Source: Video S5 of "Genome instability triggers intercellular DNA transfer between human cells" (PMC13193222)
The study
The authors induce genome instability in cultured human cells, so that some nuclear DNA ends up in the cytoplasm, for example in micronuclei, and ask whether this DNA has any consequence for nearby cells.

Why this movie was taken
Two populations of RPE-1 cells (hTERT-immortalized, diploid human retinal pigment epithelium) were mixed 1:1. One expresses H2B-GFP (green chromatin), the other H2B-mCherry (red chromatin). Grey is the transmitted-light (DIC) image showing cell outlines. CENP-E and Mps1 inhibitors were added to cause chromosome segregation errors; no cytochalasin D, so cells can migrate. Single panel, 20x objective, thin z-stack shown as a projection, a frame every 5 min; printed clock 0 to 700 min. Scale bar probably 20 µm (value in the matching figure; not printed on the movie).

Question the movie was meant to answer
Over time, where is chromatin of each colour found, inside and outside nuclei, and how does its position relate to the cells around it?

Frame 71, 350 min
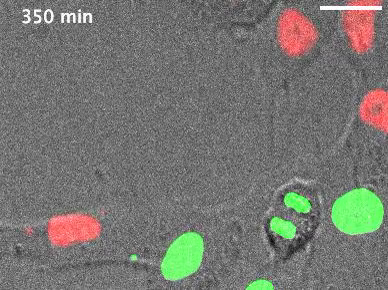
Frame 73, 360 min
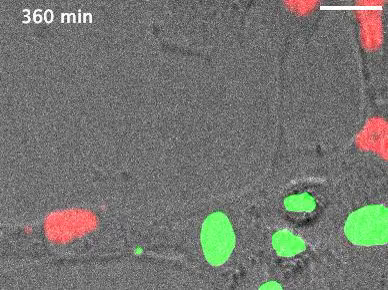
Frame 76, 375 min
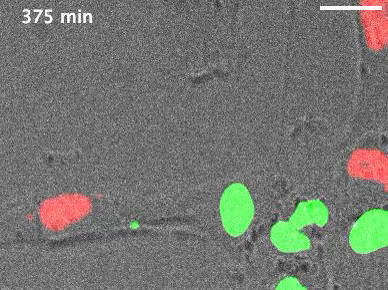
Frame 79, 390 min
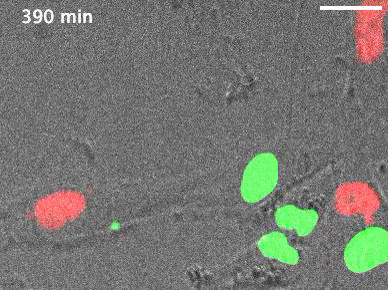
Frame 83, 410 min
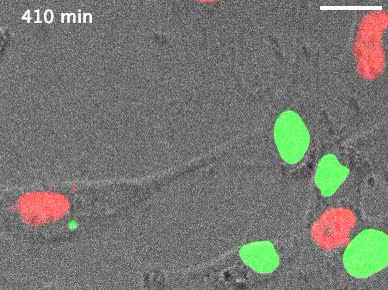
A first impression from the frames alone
The hand-over looks like a pull toward the recipient: a fast inward run followed by a perinuclear stop. Seen: the body sits where two thin lines converge (375 min). It moves about 6 µm toward the mCherry nucleus by 390 min, about 7 µm more in the next 5 min, then keeps station 3-4 µm from the nucleus, while the third GFP nucleus moves the opposite way and the lines fade. Known: retracting tails carry cargo toward their own nucleus, so this direction is wrong for GFP-tail retraction. Inference: a strand breaks or is released and the recipient's rear retraction, cortical flow or dynein transport reels the body in. This is the best window for the transfer mechanism.

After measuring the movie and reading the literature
DNA body dashes inward, stops beside recipient nucleus
In one filmed event, a green DNA-containing body near the edge of a red-labelled cell travels about 15 µm in 15 minutes and stops beside that cell's nucleus, outpacing the nucleus and micronucleus of that cell; the images cannot tell what moved it or when it crossed the membrane.

What could not be tested comes first: neither membrane has its own colour, frames are 5 min apart and no motor was inhibited. The cause of the movement, and when the body crossed a membrane, are therefore unknown.

The movement itself is real, in one event. An H2B-GFP body waits 15-16 µm from an mCherry nucleus, moves 3.3, 7.3 and 4.1 µm in three successive 5-min steps, holds 3.5-3.9 µm from the nucleus for 15 min, then settles at 2 µm. In the fastest step the recipient nucleus moves 1.2 µm and the recipient's own micronucleus 1.9 µm; that micronucleus never exceeds 2.1 µm in 35 steps. Drift and wholesale retraction of the recipient do not explain the step. The third GFP nucleus recedes steadily from 350 min and does not react.

'Toward the recipient, to a perinuclear stop' holds. 'A strand breaks or is released' is undecided. A line test found that the strand beyond the body dims in one frame (375 to 380 min), before the run, which favours release; but the line on the recipient side dims too, and a line is again detected beyond the body at 395 min. It may not be the hand-over at all: by 270-280 min the body had left the first GFP nuclei and moved nearly in step with the mCherry nucleus, and from 285 to 340 min it is lost against a passing GFP nucleus. Earlier capture, the first reader's refutation condition, cannot be excluded. An equally large step at 195 min also warns against reading speed as hand-over.

Other movies: the body ends near a recipient nucleus in 3 of 3. A fast run is seen in 1 of 2 tracked: S7, 33 µm in one 10-min interval, with a thin membrane line still leading out of the recipient afterwards; not S8. In S6, judged by eye, the body comes in with a retracting margin, which supports the retraction rival.

The paper shows this event on either side of the run (Fig 1F) and the S7 jump (Fig S1C), reports a mean of 390 nm/min under cytochalasin D, and calls transport dynamics undefined. Inward cargo transport is established biology.

Verdict: confirmed movement, ordinary in kind; inward carriage of an already captured body is the leading but unproven reading (45%). A slow-then-fast transfer rests on two of three tracked events.

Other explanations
Strand release or break, then recoil (first reader), about 20%. For: two strands meet at the body at 370-375 min, and the near line score drops from 19-21 to 12 at 380 min, before the acceleration. Against: the recipient-side line dims in the same frames; a line is detected beyond the body at 395 min (14-16, null maximum 11.6); the motion builds over 3-4 steps and peaks 15 min later; no change in GFP nucleus motion; the S7 line survives.
Recipient rear retraction or local cortical flow, about 22%. For: S6 looks like this. Against as a full cause here: nucleus and micronucleus move under 2 µm in the key step; local flow at the margin is not excluded.
Engulfment of a shed fragment, then endosome transport, about 10%. For: the body sits by a dark granule over the nucleus from about 515 min and its green signal is smaller by 630-700 min. Against: no lysosome marker; focus and bleaching not controlled.
Artefact, about 3%: drift or splice is excluded by the other objects; area and brightness of the body are similar through the run.

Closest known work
PMC13193222 (opened, passages and figures; nearest): same event, with tube transport speed and perinuclear end panels. What is left as new: only the measured slow-then-fast time course in S5 and S7.
PMC11426248 (opened, passages): mitochondria move along nanotubes into recipient ARPE19 cells, transport reduced by nocodazole, mitochondria clustered around nuclei in control cells; other cargo, no terminal run in passages read.
PMC3185697 (abstract only): adenovirus uses dynein to move to the nucleus; same inward logic, much smaller cargo.
PMC7617726, PMC11473597 (abstracts only): migrasomes from retraction fibres, taken up by other cells.
PMC9143920 (abstract only): nucleic acid transfer by nanotubes, review.

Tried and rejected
Stage drift or splice: rejected. Bulk recipient retraction as full cause: rejected for S5 only; not for S6. Speed as special to hand-over: rejected, 7.2 µm step at 195 min. Third GFP cell as proven donor: not supported. My own earlier statement that the line fades only gradually: withdrawn after the line test. First S8 tracking lost the body, redone.

